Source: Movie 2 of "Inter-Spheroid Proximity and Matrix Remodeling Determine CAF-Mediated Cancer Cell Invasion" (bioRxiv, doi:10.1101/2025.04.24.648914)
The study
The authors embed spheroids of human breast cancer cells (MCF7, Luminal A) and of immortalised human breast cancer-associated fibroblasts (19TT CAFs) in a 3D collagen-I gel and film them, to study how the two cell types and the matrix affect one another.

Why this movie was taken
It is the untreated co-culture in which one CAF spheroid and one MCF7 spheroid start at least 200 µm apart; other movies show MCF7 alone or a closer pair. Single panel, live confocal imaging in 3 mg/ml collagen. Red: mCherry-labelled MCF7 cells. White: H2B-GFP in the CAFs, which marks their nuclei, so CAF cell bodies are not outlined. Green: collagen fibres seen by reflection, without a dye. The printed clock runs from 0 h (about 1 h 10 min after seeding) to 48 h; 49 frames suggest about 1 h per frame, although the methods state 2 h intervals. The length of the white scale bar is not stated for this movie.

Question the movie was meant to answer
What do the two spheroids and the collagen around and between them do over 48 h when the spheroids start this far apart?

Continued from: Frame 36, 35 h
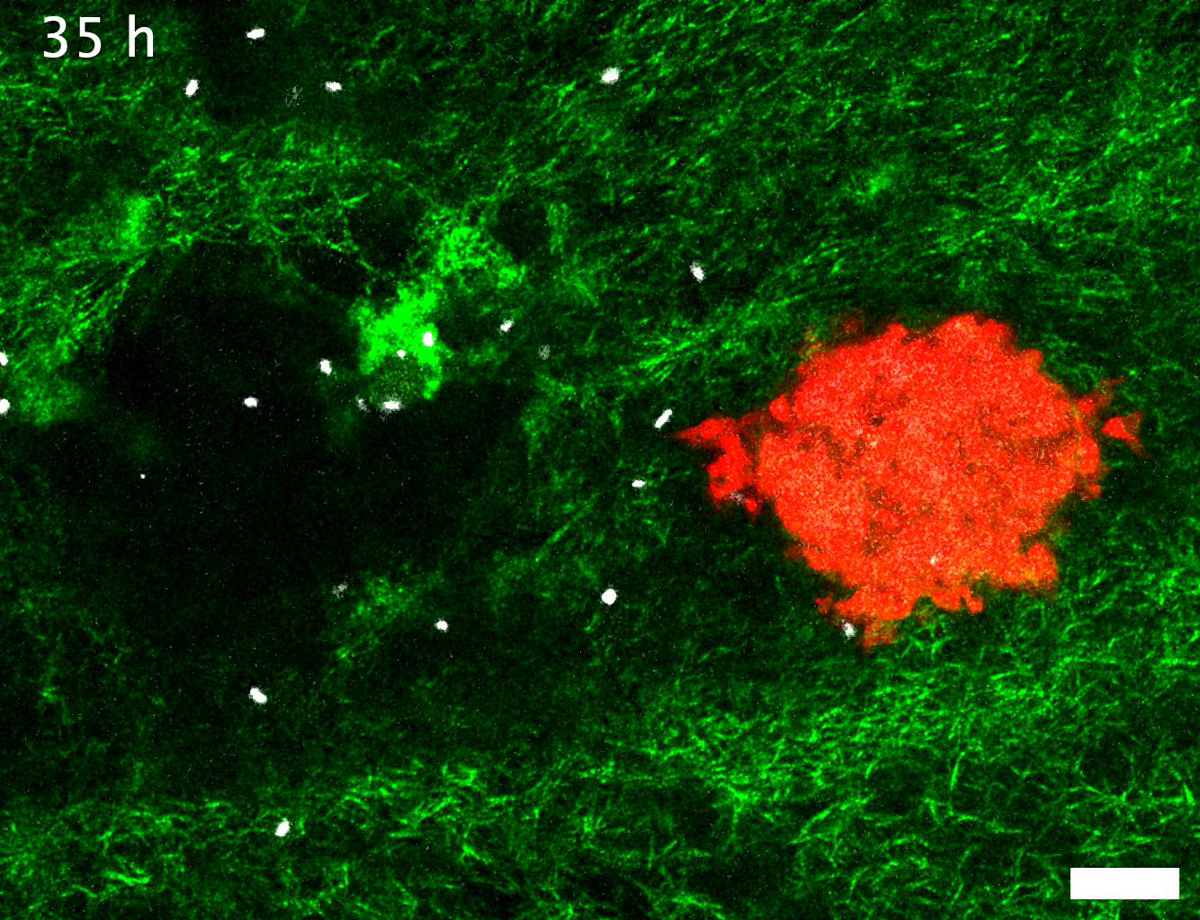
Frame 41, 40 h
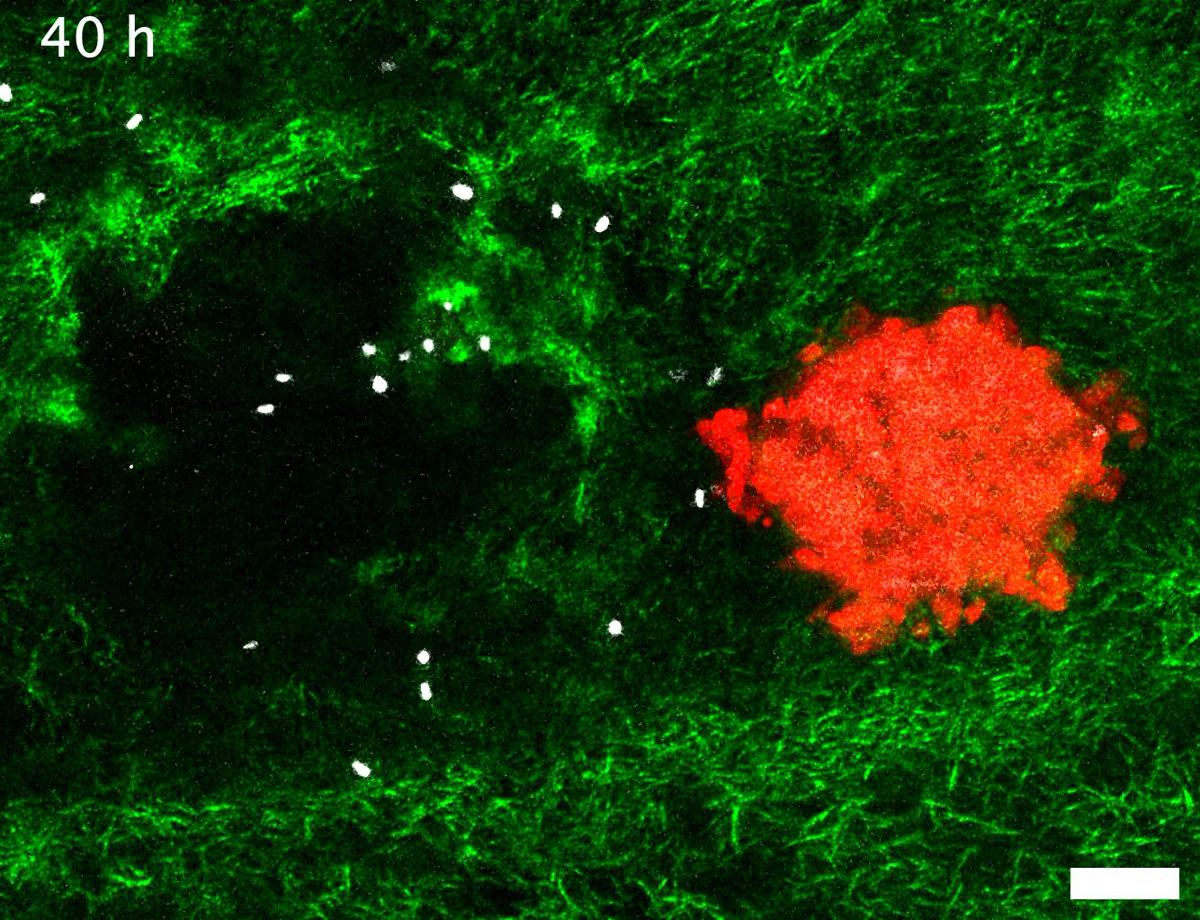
A CAF appears to cross the tumour itself. Between 37 and 40 h a small H2B-GFP nucleus travels within the MCF7 outline from the lower interior to the far-side margin, covering over half an initial spheroid diameter at the speed of CAFs migrating outside. It is probably the signal seen near the underside at 35 h, and it could be passing through the spheroid or just above or below it. Another dim nucleus lingers at the underside until 39 h.

The compacted collagen around the CAF core thins from 37 h, while a reflective strand builds on the tumour-facing rim of the widening void, strongest around 38 h. CAFs probably pulled fibres aside while proteases cleared others, although refocusing could contribute. The strand runs across the gap, so it is not a track linking the spheroids, and the aligned bundle by the tumour's shoulder has loosened.

The MCF7 spike retracts by 37 h, just as the nearest CAF nucleus backs away. Mechanical coupling could explain this, but so could spontaneous retraction; when a nucleus returns at 38 h, the spike does not regrow. Another CAF nucleus appears beside the outgrowth's base by 40 h, while one from above the core doubles back toward it, so migration is not uniformly tumour-directed.

The MCF7 area grows by about a tenth from 35 to 40 h, mostly at its ragged margin. Its far-side cluster stays attached, becoming a lobe rather than escaping.

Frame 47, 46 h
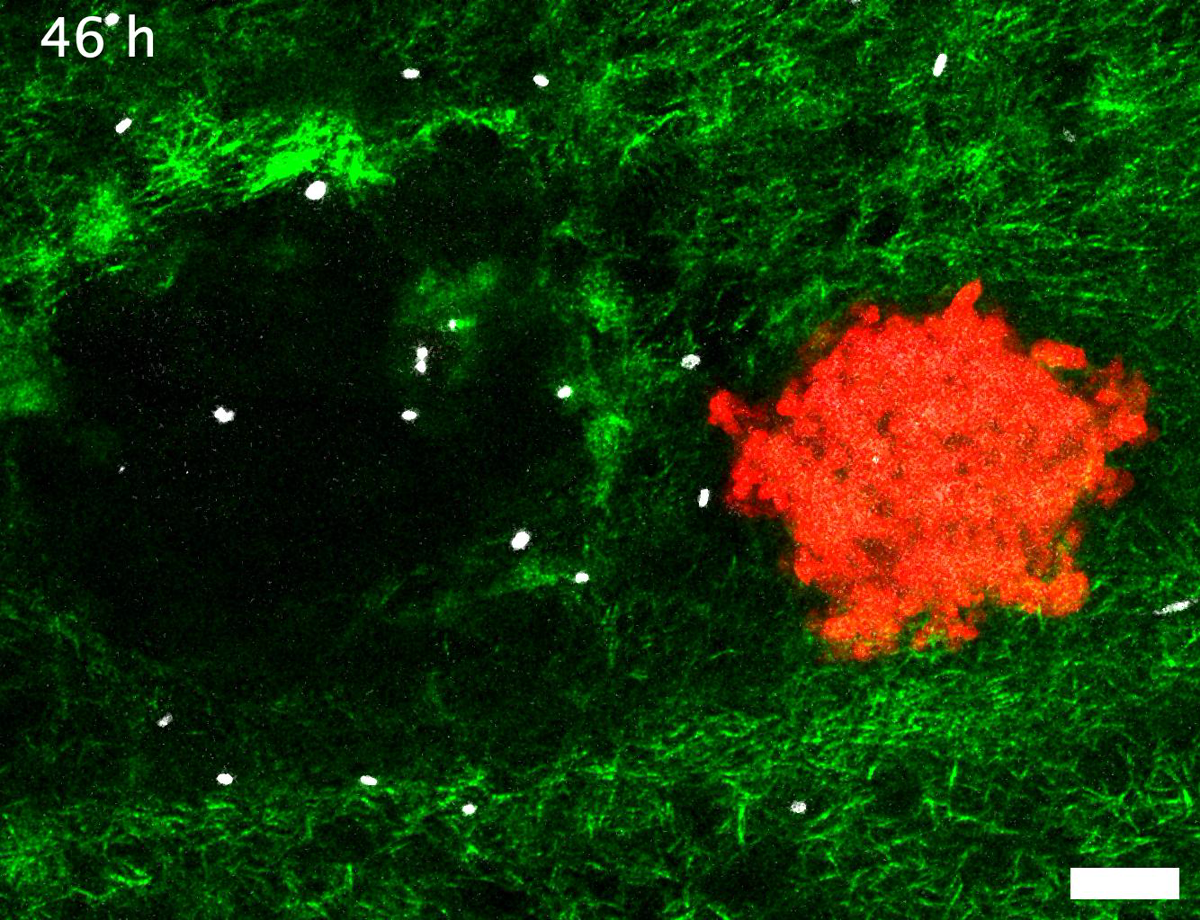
The CAFs hollow out the gel around their core and build up collagen at its edges. The fibre bridges joining the core to the surrounding matrix disappear by about 43 h, leaving a reflective island that fades by 46 h, while the upper rim of the void brightens beside a CAF migrating along it. The void now covers more than three times the initial MCF7 cross-section. Pulling plus proteolysis fits this, but out-of-plane fibres would also look empty.

CAF contact does not look like a stable endpoint. A dim nucleus just outside the far side from 41 h is probably the one that crossed the tumour's outline, and at 41 h another emerges from the underside, probably the one that had lingered there, and leaves along the collagen band. One nucleus holds its place at the base of the MCF7 outgrowth for six hours, while another at the tumour's shoulder backs away by 45 h. Others pass along aligned collagen above the tumour, supporting contact guidance over sustained attraction.

The MCF7 cells still remodel their border locally. The outgrowth narrows into a small tip away from the stationary nucleus, and a spike forms on the upper margin from about 44 h with no nucleus touching it. Secreted cues, unlabelled processes or intrinsic motility remain possible; the mass stays cohesive.

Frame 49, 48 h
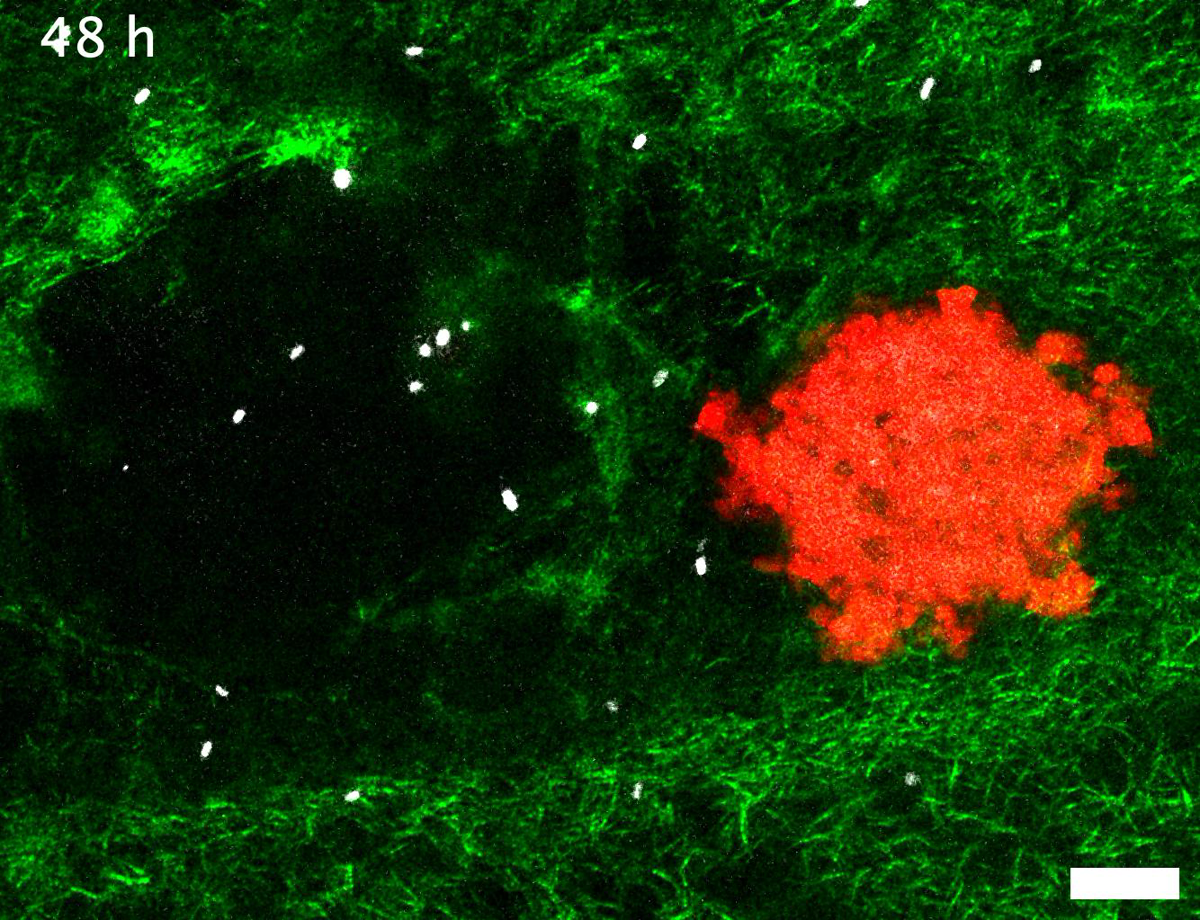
The CAFs keep migrating and remodelling collagen at 48 h, moving alone even inside the cleared zone. Two nuclei that had already been travelling there as neighbours overlap at 46 h, touch at 47 h and are well separated by 48 h. They met and parted, so this is not a division.

The CAF stationed beneath the MCF7 outgrowth leaves its post, sliding down the tumour's flank, while the one above it backs toward the void. By 48 h a collagen strand runs from a reflective knot on the void's rim toward that retreating nucleus, probably fibres drawn taut by its pulling. Elsewhere the upper rim thins and the central island fades further, so local compaction is again short-lived, while the void reaches about four times the initial MCF7 cross-section.

The MCF7 outgrowth persists, slightly longer, without its neighbour, and the upper spike blunts. A fine point appears on the flank facing the CAF's new position at 47 h and becomes a short finger by 48 h. The tumour ends rough-edged yet cohesive, at about 2.6 times its initial area. In the paper's MCF7-alone movie a spheroid also grows about 2.7-fold and turns ragged, so these CAFs have neither dispersed this tumour nor clearly enlarged it.

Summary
Contractile, migratory CAFs and cohesive epithelial MCF7 cells share one collagen network but behave very differently. From the first hours the CAFs draw fibres toward their spheroid from all sides. They leave it as single cells from 3–4 h, and by 12 h are dispersing in every direction. Their stop-and-go migration, often along aligned fibres, takes some across the gap by about 30 h. Nuclei reach the tumour border at 31–35 h; several later back away, and one appears to cross the MCF7 outline and emerge beyond it by 41 h.

CAFs gather reflective collagen in temporary patches (18–24 h, 28–37 h), while a poorly reflective void opens beside their core from 18 h, triples in area between 28 and 30 h, and reaches about four times the initial MCF7 cross-section by 48 h. Pulling plus proteolysis probably explains this, although steeply oriented or out-of-plane fibres would also look empty.

The MCF7 spheroid enlarges steadily to about 2.6 times its initial area, develops a bulge facing the CAFs from about 9 h, and then forms lobes and spikes on every side. These extend, blunt and retract, yet the tumour remains one mass at 48 h. Proliferation, motility and secreted signals may all contribute.

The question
The movie largely answers this. Over 48 h the CAF spheroid disperses and some CAFs bridge the initial gap, while the MCF7 spheroid enlarges and roughens without dispersing (0, 12, 30, 48 h). Collagen is pulled toward the CAFs, lost from view around them and piled up at the void's rim. An aligned bundle reaches toward the tumour's upper shoulder only briefly (34–35 h); no lasting tract joins the spheroids.

The paper's other movies set the scale. MCF7 alone also grows about 2.7-fold and turns ragged, with no void. A pair placed closer is joined by strained collagen by 8–12 h, and its MCF7 cells spread about 5-fold. So at this larger distance a CAF effect on MCF7 growth is not evident. Each condition is one movie, and starting sizes differ. This movie still does not show whether CAFs shape individual outgrowths: the first bulge precedes any visible nuclear proximity, far-side lobes form too, and CAF processes and secreted factors are invisible. Nor does it establish attraction.

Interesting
1. The remaining CAF core shifts toward the tumour by nearly one initial MCF7-spheroid diameter, while fibre landmarks in the band below move less than a tenth as far. Unequal traction, or recoil as the gel tears on one side, could move it. I am fairly sure of the shift but not its cause, since membership changes. Track nuclei in 3D, with bead-based traction maps and myosin inhibition.

2. The void surrounds the CAFs, while fibres persist close to the MCF7 border. In the movie of a co-culture treated with the metalloproteinase inhibitor batimastat, a void still opens beside the CAFs but stays near 3% of the field, against about 16% here. Pulling may therefore open the gap and proteolysis enlarge it; confidence is high for the asymmetry, moderate for the mechanism, since geometry differs and drug activity is not shown. Use dye-labelled collagen z-stacks, a cleaved-collagen probe, and combined MMP and myosin inhibition.

3. A CAF nucleus seems to travel across the MCF7 outline from its lower interior to its far side (about 35–41 h), yet the tumour does not come apart. Confidence is high that the signal moves, low that it goes through the spheroid rather than over or under it. Label CAF membranes and image the spheroid in depth.

